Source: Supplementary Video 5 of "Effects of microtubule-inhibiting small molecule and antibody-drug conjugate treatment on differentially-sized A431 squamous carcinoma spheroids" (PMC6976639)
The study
The authors grow human A431 squamous carcinoma cells as spheroids in round-bottom ultra-low attachment plates and follow their size by live imaging during treatment with a microtubule inhibitor, given as a small molecule (MMAE) or as an anti-EGFR antibody-drug conjugate (033-F).

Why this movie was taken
It belongs to a set (Videos 3-5) showing single spheroids over a 14-day treatment. The spheroid was probably seeded at 800 cells and grown for 9 days first; day 0 is the start of treatment. The caption gives no drug or dose; it is most likely 033-F at the lowest concentration tested, but this is unsure. Grey is transmitted light (phase contrast); red is the nuclear fluorescent protein mKate2, stably expressed by the cells. One field, Incucyte imager, about one frame per hour, clock from day 0 to day 14. Scale bar 300 µm; field 1.62 x 1.21 mm.

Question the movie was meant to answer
Do the size and appearance of the spheroid change during treatment, and if so, when and where?

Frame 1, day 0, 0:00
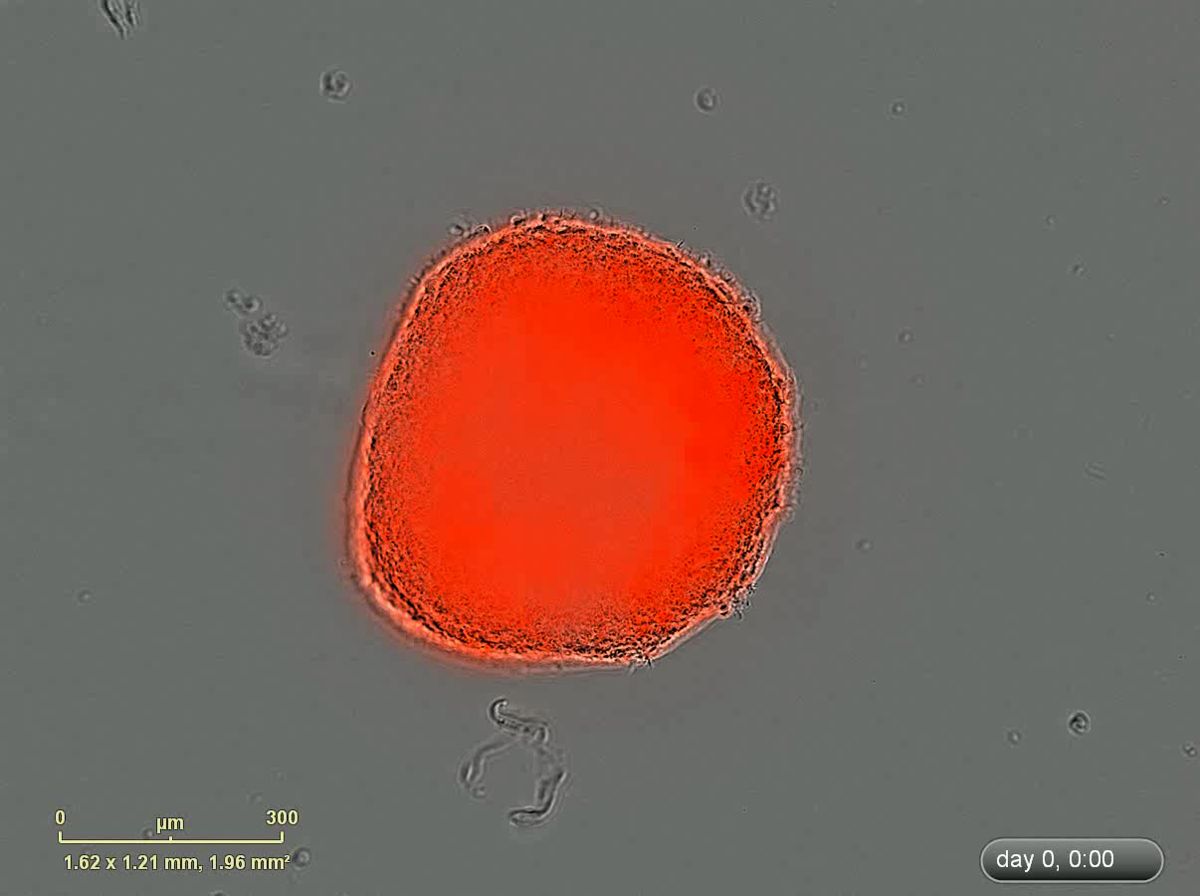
A431 carcinoma cells, held together by cell-cell adhesions because they cannot grip the ultra-low attachment well, have built a compact spheroid just over 600 µm across: a smooth, continuous outer boundary with only a few rounded cells or fragments clinging to it. mKate2 marks the nuclei of living, protein-making cells, and its strong signal across the whole body says the mass is rich in expressing cells. The signal is summed through hundreds of micrometres of tissue and is near saturation in the outer part, yet the centre, the thickest part, is already slightly weaker. In other spheroids of this size, oxygen and nutrients run short inside, so dividing cells concentrate in the outer layers around a quiescent or necrotic centre; that is probably starting here, although the signal alone does not show whether the core is alive.

The treatment tests this arrangement. MMAE blocks tubulin polymerisation, so cells that enter mitosis cannot build a working spindle, arrest and often die. If the drug is the antibody-drug conjugate, it must first bind EGFR, which A431 cells carry in great excess (about two million sites per cell, PMC8909960), be internalised and release its toxin; the outermost cells would probably capture most of it. Growth then depends on whether division outpaces death and shedding. At day 0 the spheroid is intact, with little loose material around it: a pre-response baseline.

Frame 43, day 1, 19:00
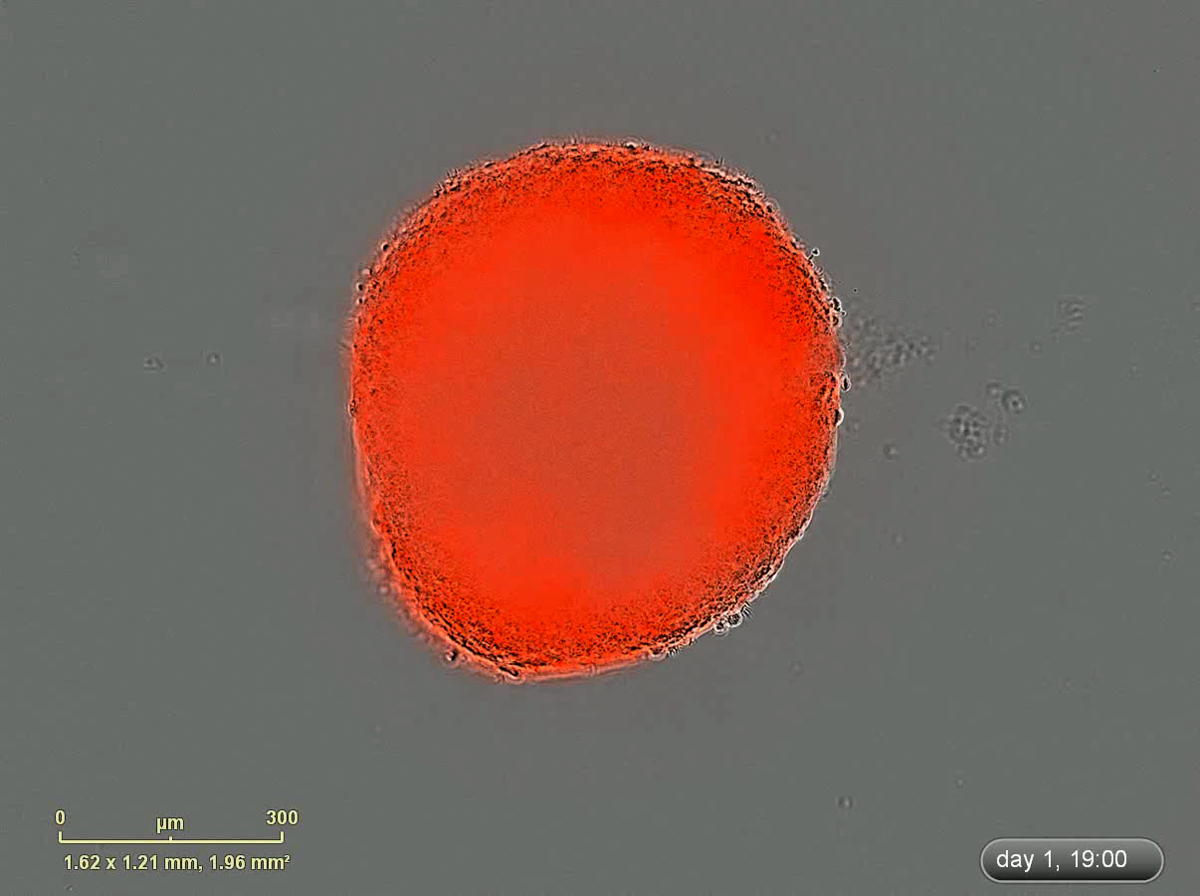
The spheroid is still growing through the first 43 hours: division, and perhaps some cell swelling, outpaces loss. Its mean diameter rises from about 615 to 705 µm, roughly a third more projected area, at about 2.2 µm per hour, while the boundary stays continuous, so cell-cell adhesion holds. A few more rounded cells stud the rim. They could be dividing, mitotically arrested or dying cells. In the first hours many loose rounded bodies drift in the medium, probably stirred up when the drug was added, and by about day 0, 12:00 they have settled into clumps beside the spheroid. Those clumps do not build up further, so any drug effect has not yet stopped expansion. Conjugate uptake and toxin release, then entry into mitosis, would all delay a response.

Meanwhile the core, slightly weaker from the start, loses mKate2 signal relative to its surroundings, gradually, until a dull centre sits inside a brighter shell. The thickest part should be brightest if all cells expressed equally, so central cells are probably starved or dying: mKate2 also needs oxygen to mature. Greater light scattering in a thicker mass could contribute. Growth alone could explain this core, without drug; it does not prove necrosis.

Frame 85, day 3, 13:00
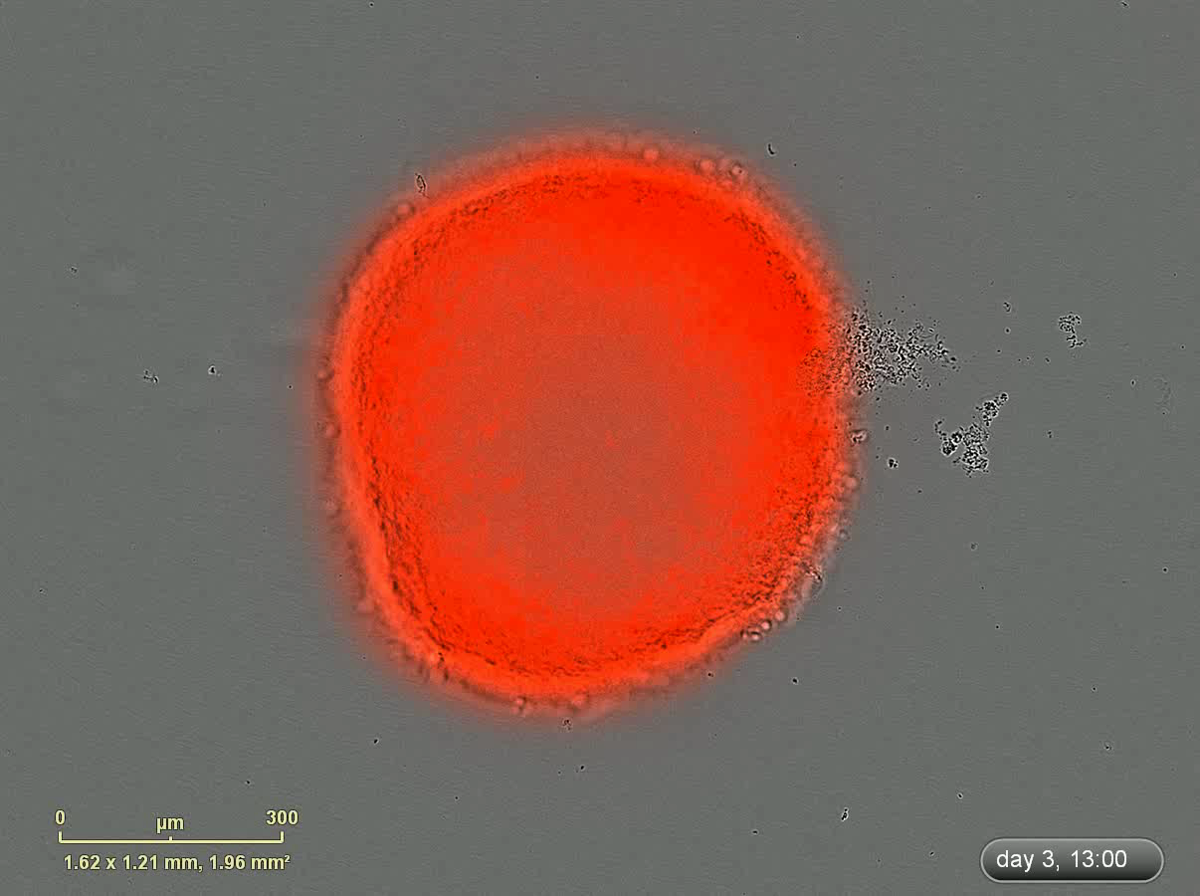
The spheroid is still expanding, but more slowly: its mean diameter goes from about 705 to 750 µm by day 3, 6:00, some 1.3 µm per hour, about 60% of the earlier rate. A proliferating shell of constant thickness would keep adding radius at a steady pace, so net gain per outer cell has probably fallen. Early drug-induced mitotic arrest or death could do this, but so could nutrient limitation: in a companion movie of a spheroid assembling from loose cells, presumably without drug, growth through the same size range runs at about 1.2 µm per hour. The slowing therefore needs no drug effect.

The rim becomes rougher, studded with small rounded cells and ragged tufts, which suggests surface cells are rounding or loosening, yet the mass stays cohesive. The mKate2-poor core persists and deepens slightly, with little change in width, as expected if oxygen and nutrient reach set its border.

At day 3, 13:00 the focus has dropped toward the well floor, so the wider glowing edge is not a growth burst, and the debris now sharply seen beside the spheroid was already there, blurred, rather than freshly shed.

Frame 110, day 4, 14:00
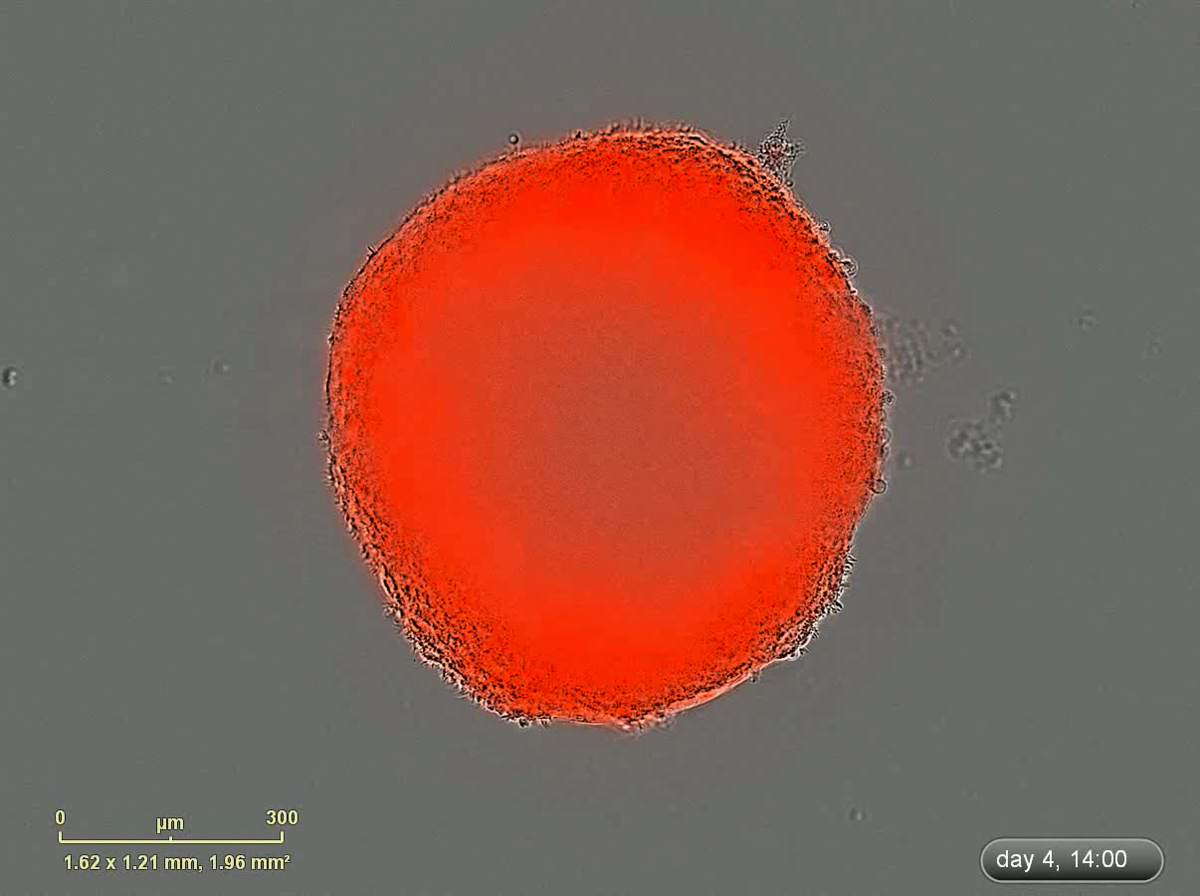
The spheroid is still gaining cells or volume faster than it loses them, but the gain keeps slowing. Its mean diameter rises from about 760 µm, once focus returns to the spheroid's mid-height, to roughly 780 µm by day 4, 14:00, about 5% more projected area. That is some 0.8 µm per hour, compared with about 1.2 just before. Outer cells are probably still completing mitosis, either because too little toxin reaches them or because its effect is delayed; with a smooth decline and no abrupt break, growing nutrient limitation explains the slowing at least as well as drug.

The mKate2-rich shell stays broad around the dull core, whose width stays close to 395 µm; expressing cells are not visibly being depleted. The rim remains rough, and by day 4, 8:00 a small granular tuft protrudes from it and then enlarges. It is probably a clump of loosened or dying cells still attached to the surface. Debris in the well barely changes, so shedding remains slight.

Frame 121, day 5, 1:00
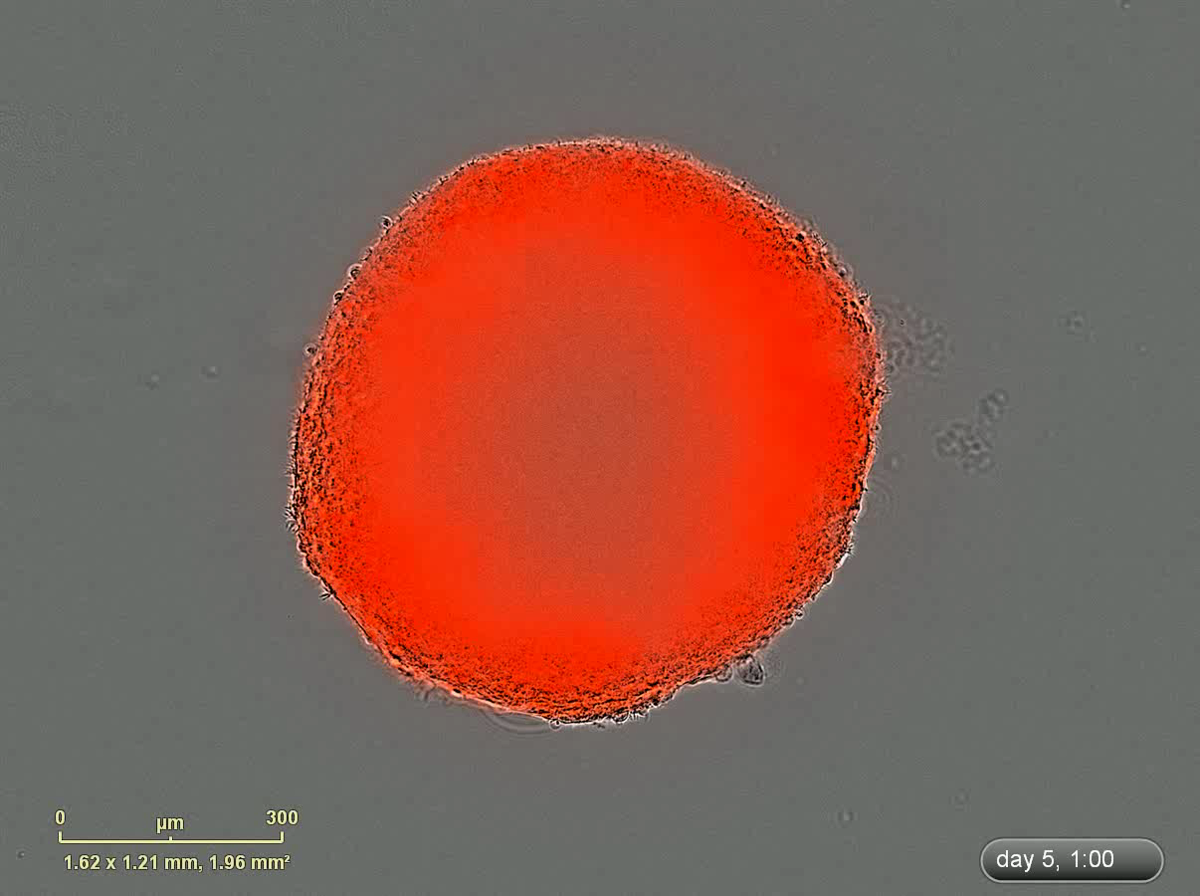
The spheroid is at most growing slightly: its mean diameter goes from about 780 to 785 µm. The mass has become wider and less tall, so part of this small gain could simply be an uneven body turning to show another side. Outer cells are therefore at least replacing what is lost, with no sign of net shrinkage, and cell-cell adhesion still holds the boundary together. For several of these hours the focus lies on the plate plastic, so the wide glow then is blurred mKate2 light.

The granular tuft is gone from its earlier site, and a similar clump now hangs from the opposite end of the same flank, while debris in the well stays in place. The unattached spheroid has probably rolled, though the first tuft could have detached and another formed. Rolling would also explain why the mKate2-poor core now looks narrower and elongated; central cells are unlikely to have regained reporter in 11 hours. The expressing shell remains broad, and shedding slight.

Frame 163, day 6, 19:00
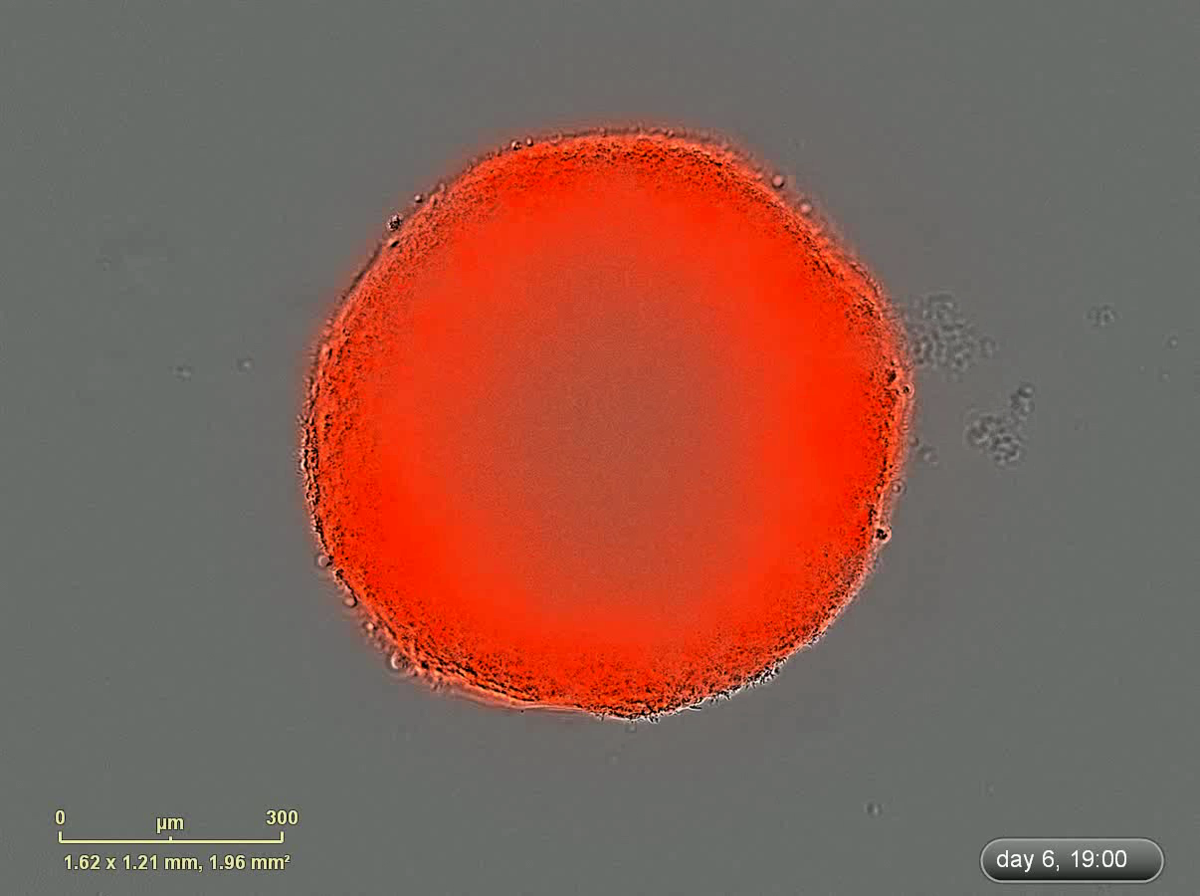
Growth is now slow but has not stopped: cell gain in the outer shell still slightly exceeds loss. The spheroid's mean diameter creeps from about 785 to 795 µm by around day 5, 15:00 and on to about 808 µm by day 6, 18:00, some 0.5 µm per hour, with no clear plateau. Division at the surface could be partly offset by mitotic arrest and death, or by core cells shrinking and breaking down. A companion spheroid, presumably without drug, grows at a similar pace at this size, so nutrient limitation alone could set it.

The core slowly becomes duller and broader, from about 380 to 400 µm wide, so mKate2 loss is probably spreading outward through starved or dying cells, though a turning body could contribute to its shape. The surrounding shell remains strongly expressing and the boundary cohesive. The hanging clump disappears, and another shows briefly at the opposite side around day 6, 4:00, so some surface cells are loosening or detaching, yet little debris gathers in the well. The softer rim at the end is a focus change.

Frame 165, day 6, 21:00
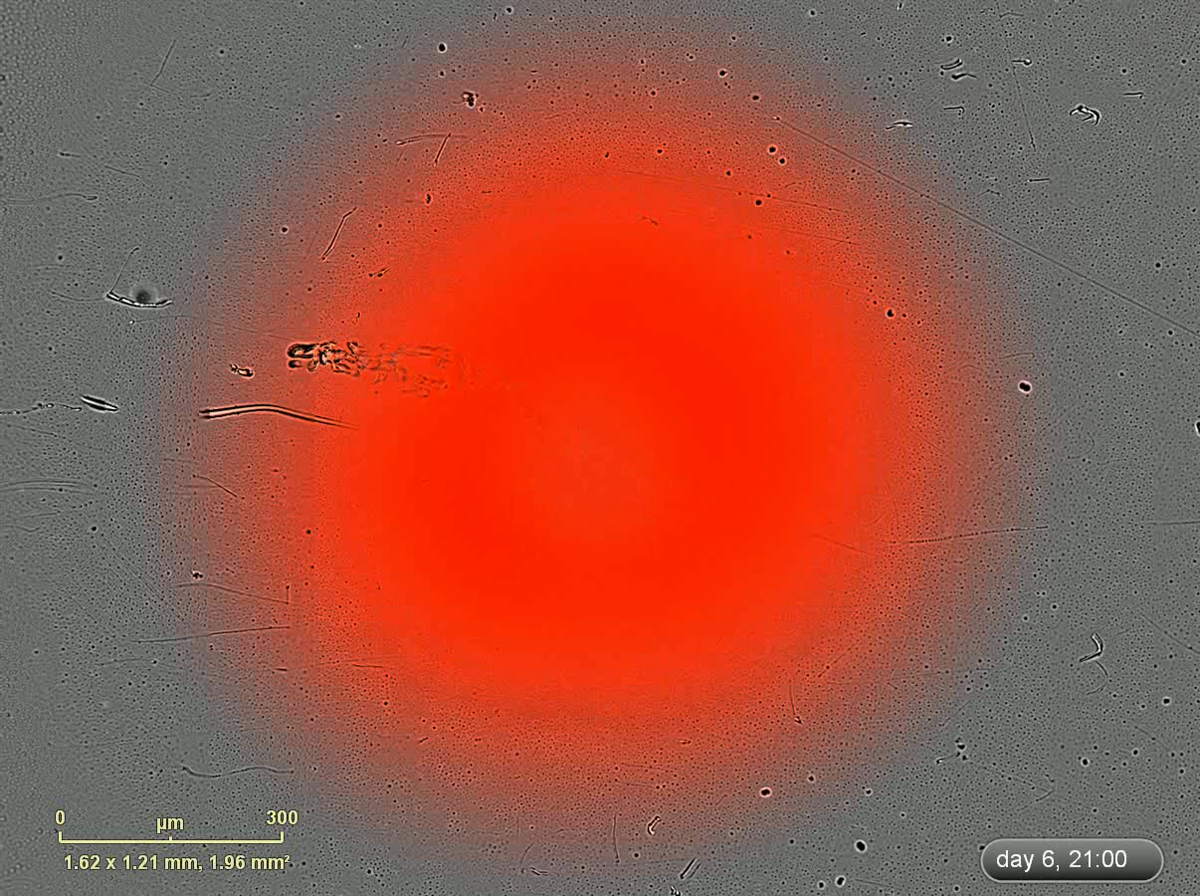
The spheroid shows no biological change in these two hours. At day 6, 20:00 it is still a cohesive mass about 810 µm across, with a broad mKate2-rich shell around the dull core; its slow net gain, about 1 µm in this time, is too small to see. Rounded cells still stud its sharply seen rim, which confirms that the softer edge an hour earlier was only focus. They are probably loosening, arrested or dying surface cells, but they remain attached.

At day 6, 21:00 the focus has landed on the scratched plastic of the plate, far from the cells, so the wide glow is blurred mKate2 light. It does not mean that the spheroid has swollen or dispersed, or that core cells have regained reporter: neither could happen in an hour. The faintly weaker centre of the glow fits a core still poor in mKate2. Size and surface shedding cannot be judged at this time point.

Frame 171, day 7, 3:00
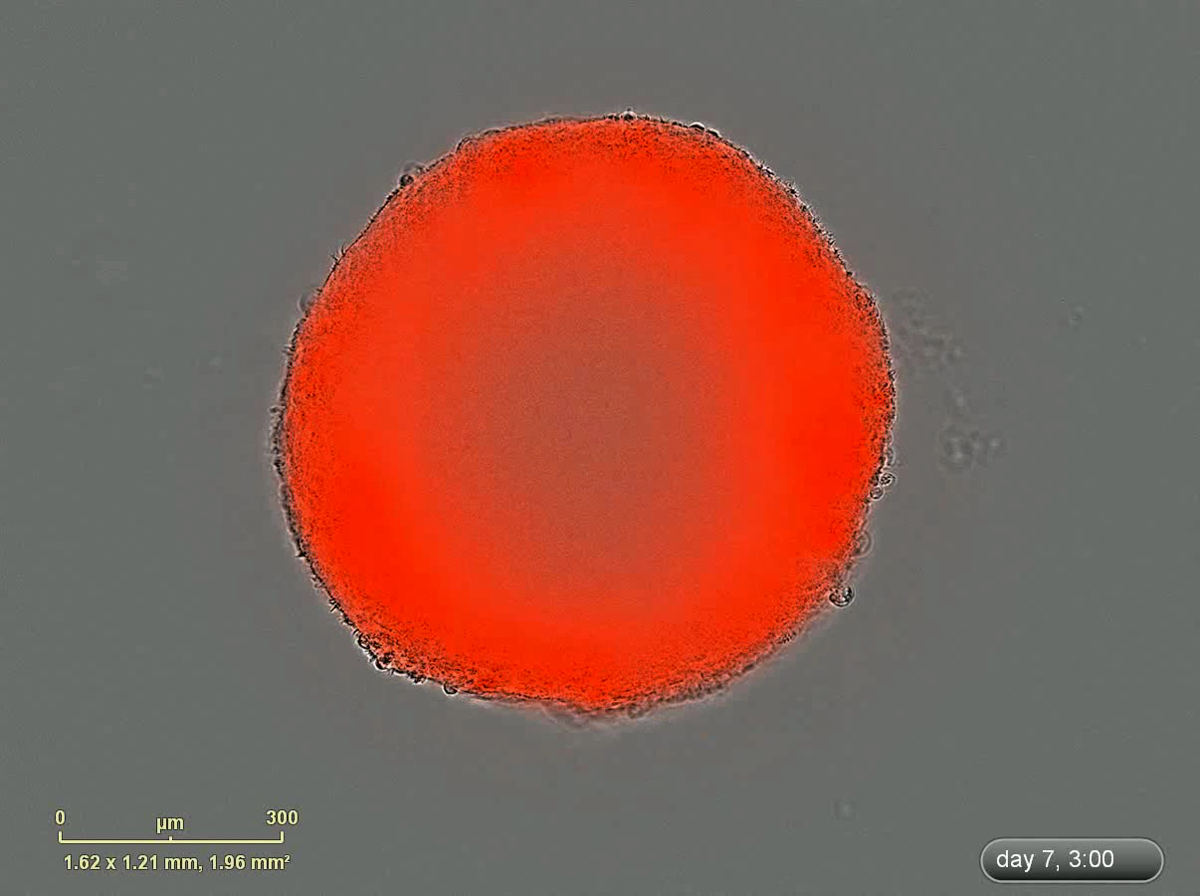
Outer cells in the spheroid still gain slightly on loss. Once focus returns at day 6, 22:00-23:00, the mass is again compact, about 808 µm across and 813 µm by day 7, 3:00; this small rise continues the earlier drift but is within the scatter of five hours. The compact outline confirms that the preceding wide glow was blurred light.

The core remains strongly depleted of mKate2, a dull zone roughly 400-410 µm wide inside a shell about 200 µm thick. That depth is close to the reach of oxygen in other tumour spheroids (a diffusion limit of about 230 µm in DLD1 spheroids, PMC3899881), and a companion spheroid of the same diameter, presumably without drug, has a core just as wide. Starvation therefore probably sets the border.

At the surface, a few rounded cells or large blebs bulge from one flank. One at nearly the same site persists from about day 7, 0:00 to 3:00, sometimes looking granular. Normal mitotic rounding usually lasts about an hour, so mitotic arrest or death is plausible, though hourly images cannot prove it is the same cell. These bodies show little mKate2, which fits dying cells or blebs, but also a reporter diluted when the nuclear envelope breaks down. Debris in the well does not build up, so shedding remains slight.

